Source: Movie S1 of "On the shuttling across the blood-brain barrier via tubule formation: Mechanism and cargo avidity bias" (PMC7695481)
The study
The authors use synthetic polymer vesicles (polymersomes) carrying different numbers of angiopep-2, a peptide that binds the receptor LRP1, to study how brain endothelial cells, the cells of the blood-brain barrier, handle cargo that binds this receptor with different overall strength.

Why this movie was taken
It is live 3D imaging over time of polymersomes meeting the cells. Mouse brain endothelial cells (bEnd3) were grown as a polarized layer on a porous transwell membrane. Polymersomes with on average 22 angiopep-2 ligands each, labelled with Cy5 (red), were added to the apical (blood) side. Cell membrane is stained with CellMask (cyan) and nuclei with DAPI (blue). There is one panel: a tilted 3D rendering of a confocal z-stack. Stacks were taken about every 8.2 s for about 40 min; the printed clock (h:min:s) runs from 00:00:00 to 00:39:45. No scale bar is seen in the first and last frames, and which face of the block is apical is not labelled.

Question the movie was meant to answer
Where on the cells does the polymersome signal appear, and how do its number, size, shape and position change over time?

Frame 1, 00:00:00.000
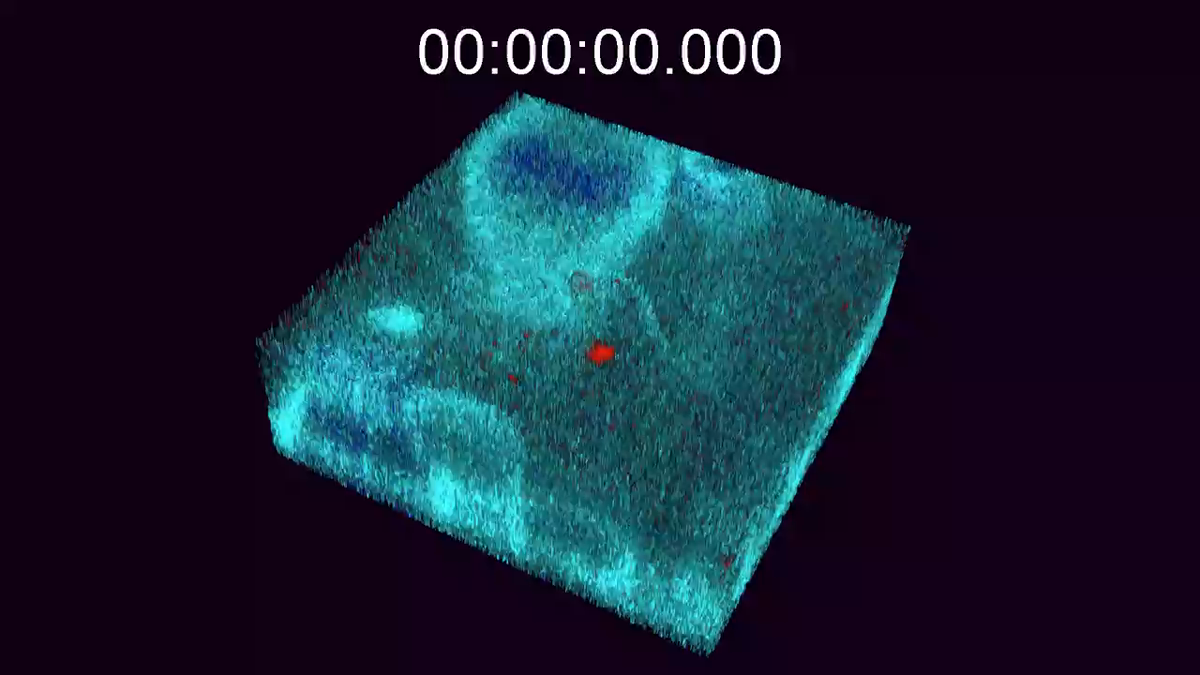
Brain endothelial cells form the blood-brain barrier: tight junctions restrict passage between cells, so large cargo mostly has to cross through them by transcytosis. LRP1, an endocytic receptor, can bind ligand on the blood side and carry it inward, to be recycled, sent to lysosomes or released on the brain side. A polymersome with about 22 angiopep-2 peptides can engage several LRP1 molecules at once, so its overall binding strength (avidity) may bias that choice. With transferrin-receptor antibodies, very strong binding is known to favour lysosomal degradation over crossing (PMC6175443). The experiment asks what the cells do with this multivalent cargo.

At clock zero, this patch of bEnd3 layer holds little concentrated cargo. DAPI marks parts of at least two nuclei, each inside a tall, CellMask-rich cell body. Between the bodies lies a broad CellMask-poor space, which could be thin cell margins or fluid beside them. There, Cy5 forms one compact, bright focus, with a few faint specks nearby and a weak ring-like profile at the edge of one perinuclear region. Relative to the nuclei, the focus looks too large for a single vesicle, so it is probably a cluster, floating, bound at the surface or already in an endosome. One view with the apical face unlabelled cannot separate these, and clock zero may not be the moment of addition.

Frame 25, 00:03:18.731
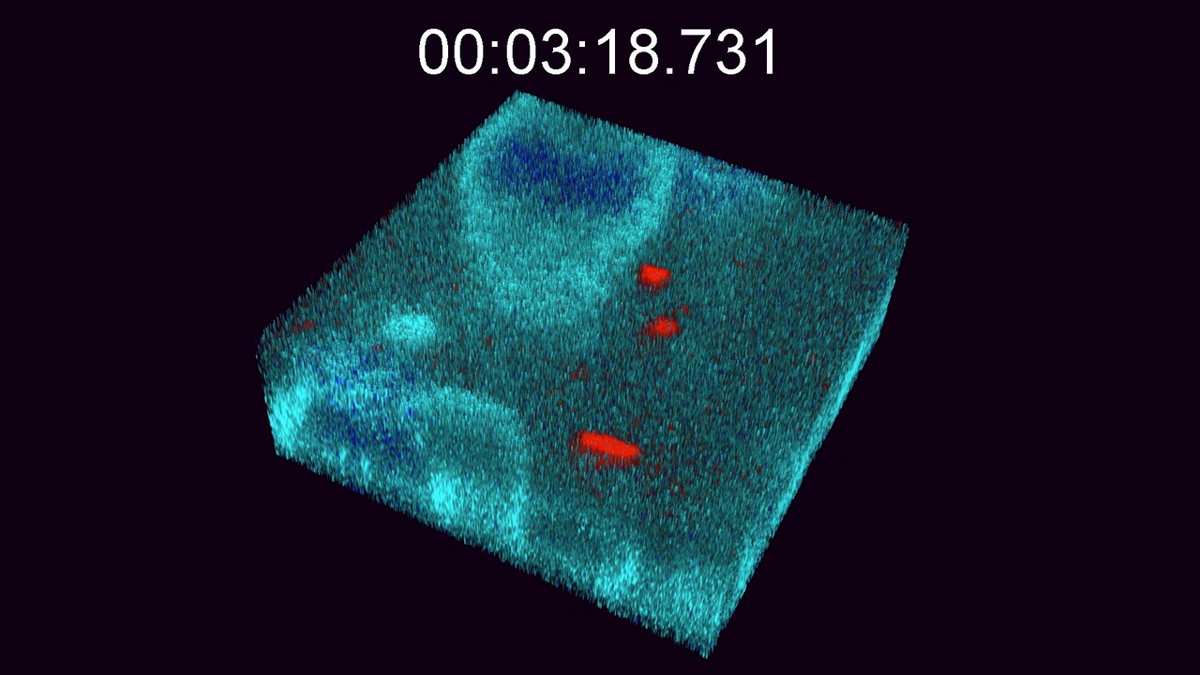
The endothelial layer now meets a few large clumps of polymersomes, and the largest behaves like a free, tumbling body. Small foci shift between the first stacks and none is left by 0:33; cargo then stays sparse until a large accumulation appears near the cut side at 1:31. From about 2:00 one rod-like body can be followed from stack to stack. It often moves by about half its own length in 8 s and keeps changing its angle, while the cell outlines hold still. It spans about a third to under half of the far nucleus, so it must hold many polymersomes. A membrane tubule anchored in a cell would have to swing through large angles every few seconds to look like this, so a clump tumbling in fluid is more probable.

A smaller compact focus behaves differently. From 2:12 to now it stays at the margin of the far perinuclear region, wobbling only within about its own width, as a clump held by LRP1 or by other contacts with the cell would. Another compact focus wanders nearby. Binding is therefore plausible for the held focus, but neither entry nor crossing is shown.

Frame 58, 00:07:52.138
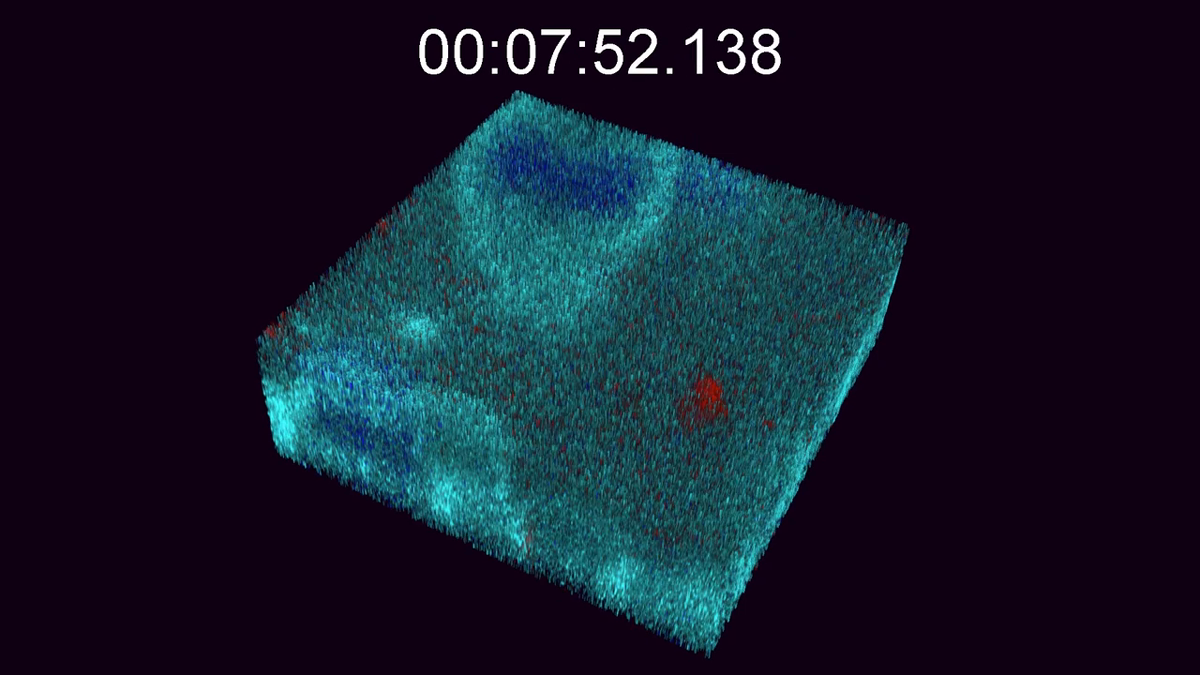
The endothelial layer still faces mainly one large polymersome clump rather than a succession of carriers. Followed through nearly every stack, the rod of 3:18 wanders through the CellMask-poor space between the cell bodies and looks in turn diffuse (4:08), rod-like (4:49), compact (5:31) and diffuse again now. A rod that tumbles and changes depth would pass through these appearances: end-on it looks compact, and out of depth or turning during a stack it looks diffuse. A tubule fixed in a cell fits less well. The focus held beside the far perinuclear region is gone by 3:35, so that contact lasted little more than a minute and was reversible.

The layer also gains its first stationary cargo. From about 5:30 a faint Cy5 streak appears on the cut side, at the foot of the near cell body's CellMask-rich wall, and it strengthens through 7:52. Because it keeps its place while the clump moves, it is the better candidate for cargo bound to or taken up by a cell, although cargo wedged between cells would look the same. No perinuclear build-up, as lysosomal delivery might produce, is evident yet, and neither is crossing.

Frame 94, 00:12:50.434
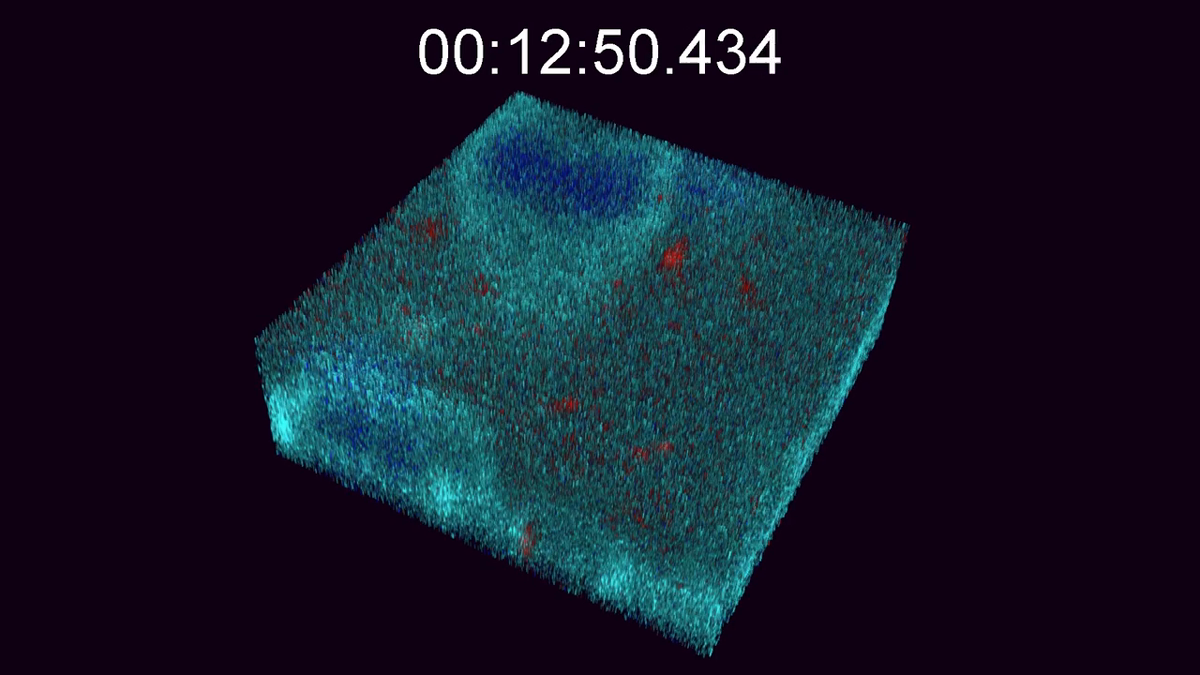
The endothelial layer still meets the same kind of large tumbling clump, which now wanders up to the far cell body while smaller foci become more common. From 8:00 to 11:30 the brightest Cy5 body stays rod-like or compact, changes angle from stack to stack, and moves through the CellMask-poor space; by about 11:40 it lies beside the far perinuclear region and remains close to it through 12:50. Its squared displacement grows roughly in proportion to time, as in a random walk with some net drift, rather than in the straight runs expected of motor transport along microtubules. It ends beside the cell, not clearly inside it. By 12:25 about ten smaller foci are scattered around both cell bodies; no split of the large body is seen, so they are probably separate arrivals.

The small streak on the cut side keeps its place through the interval, brightens until about 10:00 and then holds. Cargo is therefore retained at the foot of the near cell's wall, below the uppermost level, though its height may be exaggerated by axial blur. Whether it is intracellular, between cells or on its way across remains open.

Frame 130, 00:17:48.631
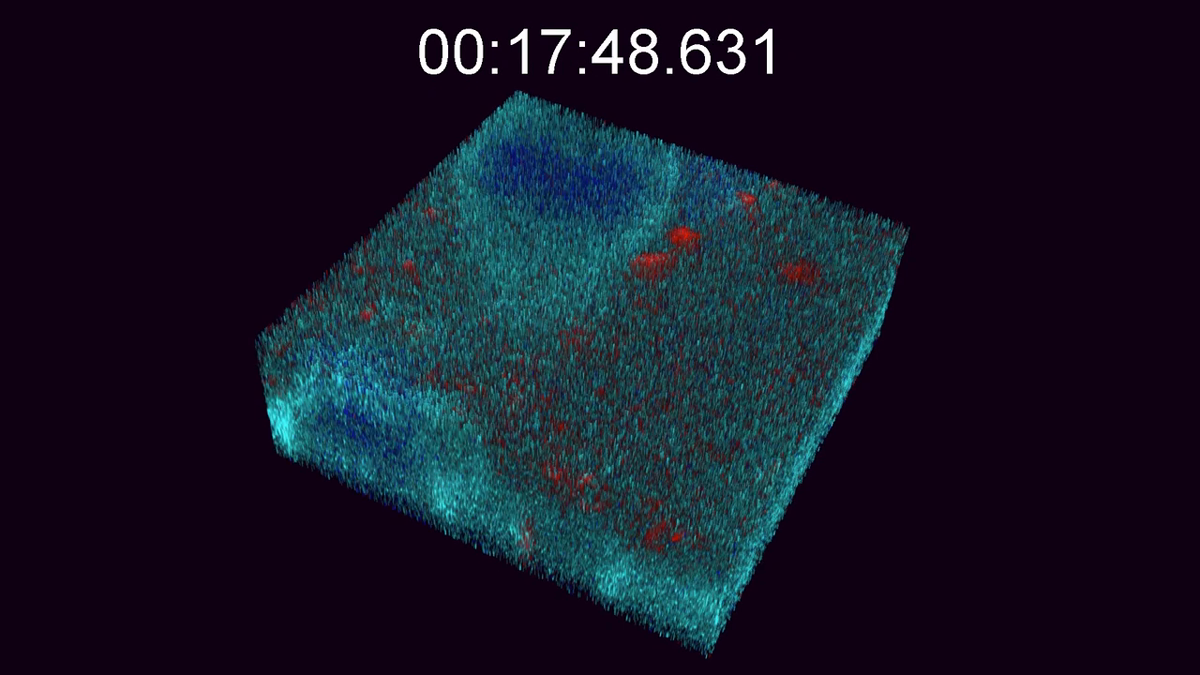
The endothelial layer keeps meeting large polymersome clumps that leave within a minute, and at 17:48 it carries more visible cargo than at most moments of this interval. From 14:13 to 14:46 a large accumulation stays near the cut side in successive stacks, changing between lobed and rod-like; by 15:03 it is gone. That is too quick for lysosomal breakdown to be likely, and the changing outline suits a loosely held clump that tumbles and then detaches or drifts off. Further bodies appear beside the far perinuclear region, with one at its margin by 16:58 and two bright ones there now. Whether they are new or earlier clumps returning cannot be told once they come close together.

The layer also acquires a finer Cy5 haze. From about 14:00 the signal between the foci rises slowly throughout the CellMask-poor space, while it does not rise over the nuclei. Single or small groups of polymersomes too fine to resolve are probably spreading there. They could be in fluid beside the layer or in small vesicles. Only the streak on the cut side holds its place, so stationary and mobile cargo coexist.

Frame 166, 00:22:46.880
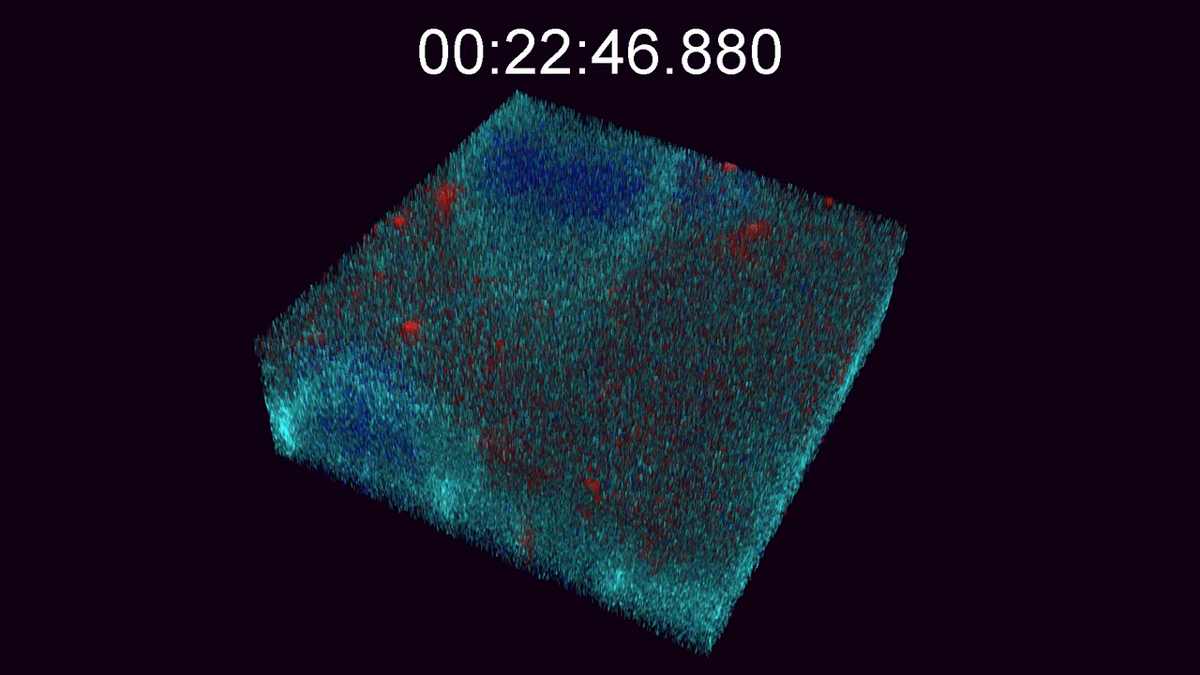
The endothelial layer does not keep the two bright accumulations of 17:48: they shift from stack to stack and have left the far perinuclear region by 18:38, and large foci are scarce at 19:28. That peak was a fluctuation, not the start of a growing store. Polymersomes then reappear mostly as smaller foci: a compact one in the CellMask-poor space at 20:17, several between the two perinuclear regions through 21:07, and now some on the opposite side of the far nucleus. Their scattered order suggests separate clumps rather than one travelling inward.

The Cy5 haze between the foci climbs only until about 19:00 and then levels off, still filling the CellMask-poor space and sparing the nuclear regions. A plateau would follow if unbound polymersomes had spread evenly through fluid beside the layer. Rapid transcytosis in vesicles too fine to resolve could also contribute, but nothing here shows it. Part of the haze's visibility comes from CellMask fading, though Cy5 itself rose as well. The retained streak on the cut side is strongest at about 18:00 to 19:30, then weakens in place and shows no progress across the layer.

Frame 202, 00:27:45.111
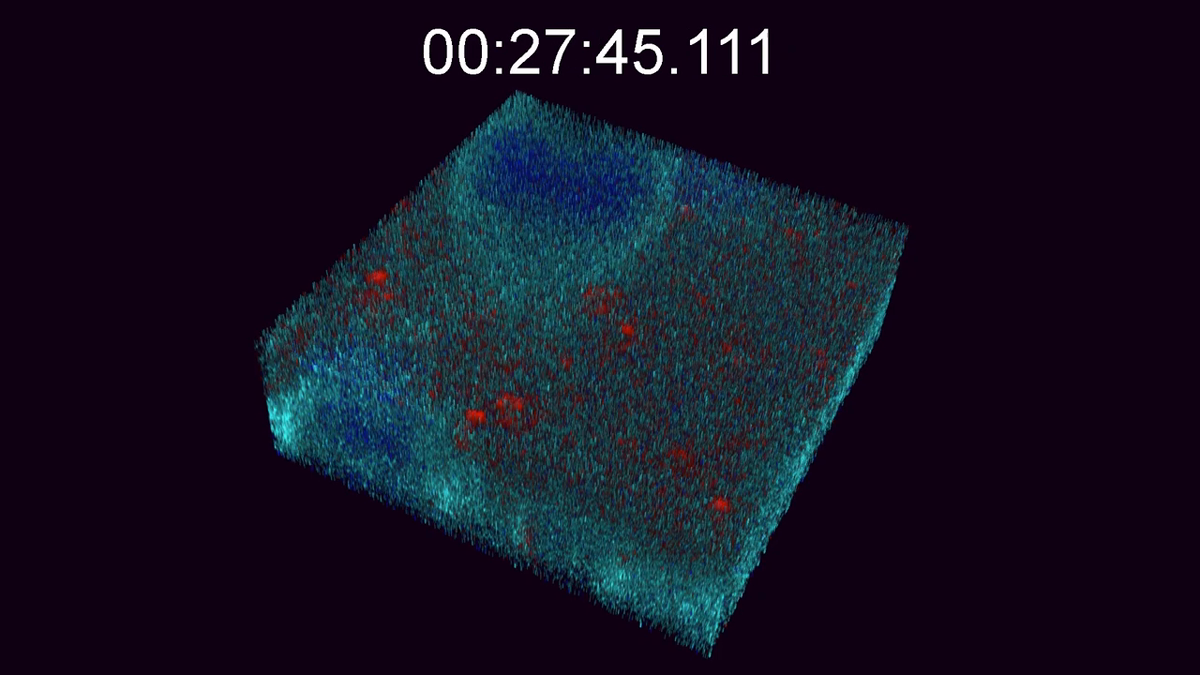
The endothelial layer meets markedly more cargo in this interval. Within about half a minute of 22:47 the number of resolved Cy5 foci rises from about 9 to about 16 per stack, and their combined area roughly doubles; both ease somewhat by 27:45 but stay above the earlier level. CellMask fades smoothly, so unmasking alone would not make such a step. More clumps have probably settled or formed next to the layer. Since the foci keep moving, this is a rise in supply rather than proof of uptake.

The large bodies again behave as drifting clumps. One is diffuse at 23:11, grows compact as it nears the cut side and is a rod there at 23:36, then breaks up or leaves the block. Another can be followed from beside the near perinuclear region at about 24:10 toward the cut side by 25:16, looking round, paired, ragged and elongated in turn. LRP1-rich tubules are a poor match, because in earlier work syndapin-2 structures in these cells were only about 0.5 µm wide and up to 2 µm long (PMC8882007), well short of a body spanning a sizeable part of a nucleus. Small CellMask-bright fragments drift through the same space. The haze stays level, the nuclear regions stay largely clear, and the fading streak does not advance.

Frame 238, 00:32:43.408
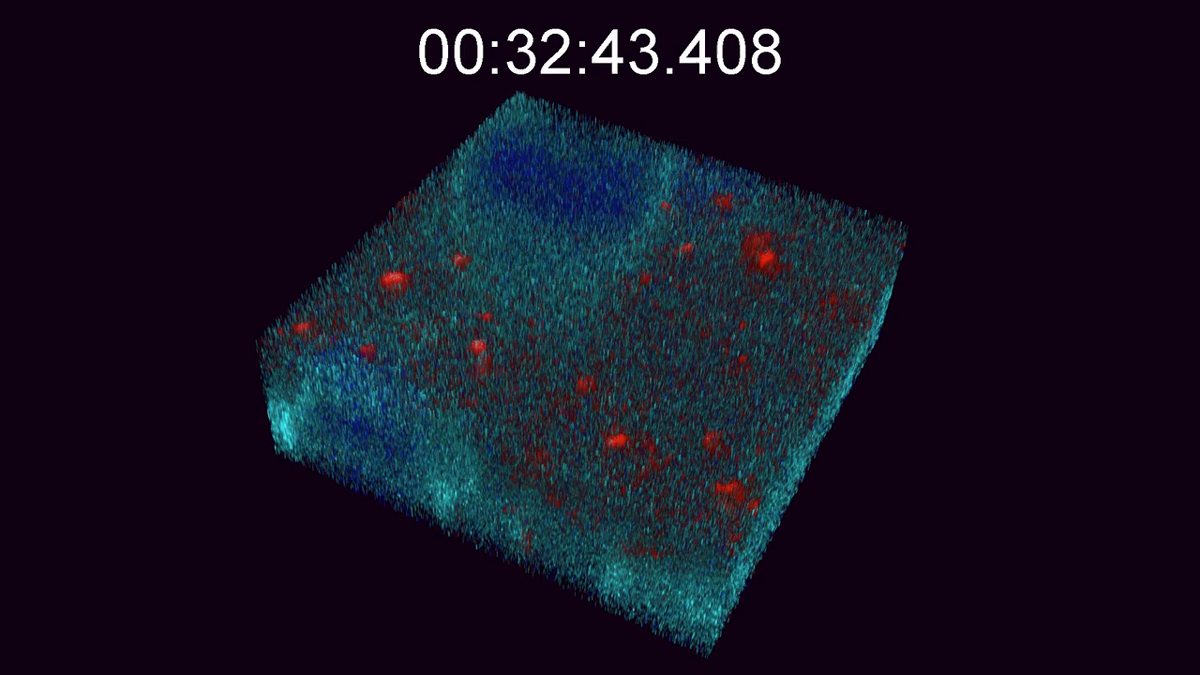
The endothelial layer keeps the higher cargo level, averaging about 15 polymersome foci per stack through this interval and about 20 at 32:43, spread through the CellMask-poor space and around both perinuclear regions. Individual bodies still come and go: a bright, elongated accumulation near the cut side at 28:34 is gone by 29:24, and a curved chain lies beside the far nucleus at 31:53. By 32:43 a large focus with a dim halo lies near there; no merging is seen.

The main event is a Cy5 cloud that passes over the layer for nearly a minute. It appears at about 30:06 over the far nucleus, spreads over the neighbouring CellMask-poor space by 30:22, is widest at about 30:31, then shifts away from the far nucleus and shrinks until little is left at 31:03. The near nucleus is never covered. Its steady movement through seven or eight successive stacks rules out a single-stack detection fault, and its passage over nucleus and cell borders alike makes cargo in vesicles unlikely. A dispersing or out-of-focus polymersome aggregate drifting in the medium is probable, and the foci inside it may be in the same fluid. The count does not jump after it passes, so it left no obvious store. The retained streak stays faint and does not advance.

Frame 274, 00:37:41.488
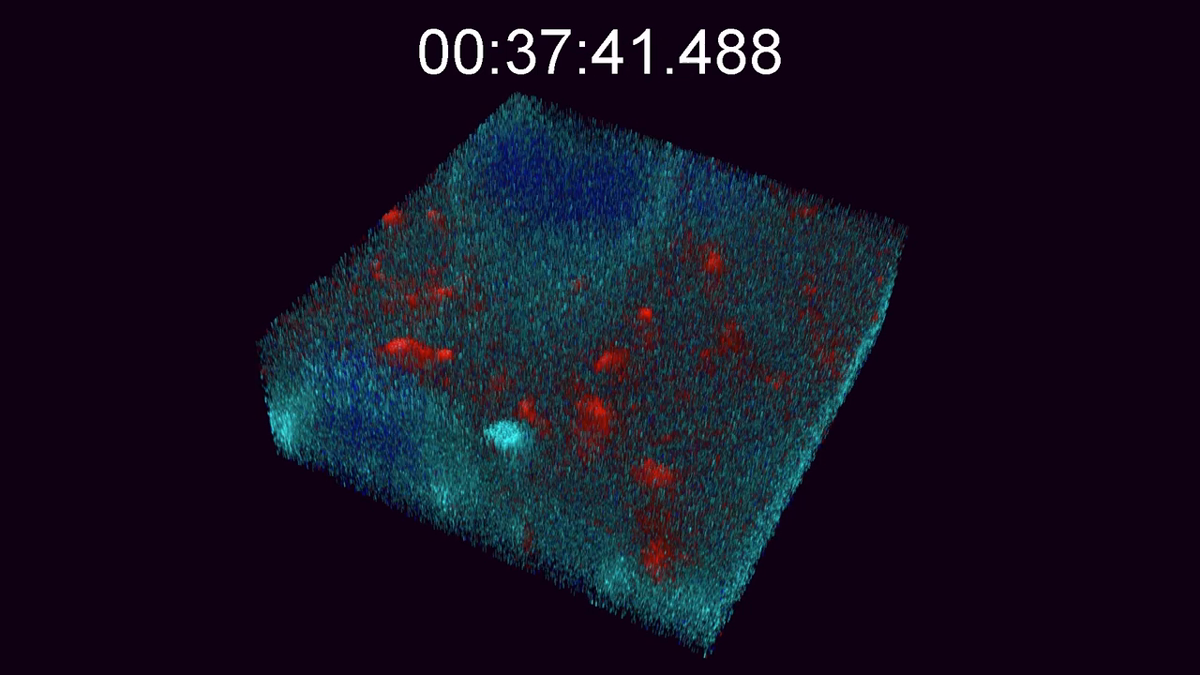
The endothelial layer has more polymersomes beside it than in any earlier interval, averaging about 19 foci per stack, though individual accumulations still turn over. Cargo dips at 33:33 without returning to the early, nearly empty state; a row of compact foci beside the far nucleus at 34:22 has largely gone by 35:12, and a broken chain lies beside the near perinuclear region from 36:02. A sharper change begins at about 37:08: within half a minute the combined area of the foci rises by more than half, and several large bodies now lie in the CellMask-poor space. Bigger clumps, more supply or LRP1-driven clustering could explain this. Half a minute of abundance does not establish uptake.

A compact, CellMask-bright body now sits beside the near perinuclear region. A faint CellMask patch appears to approach this place from the opposite side over the previous 40 s, which suits a membrane fragment or dye aggregate drifting into depth better than a bleb rising from the cell beneath. Cy5 lies next to it rather than clearly within it, so it is not evidence of a cargo carrier. The retained streak does not advance.

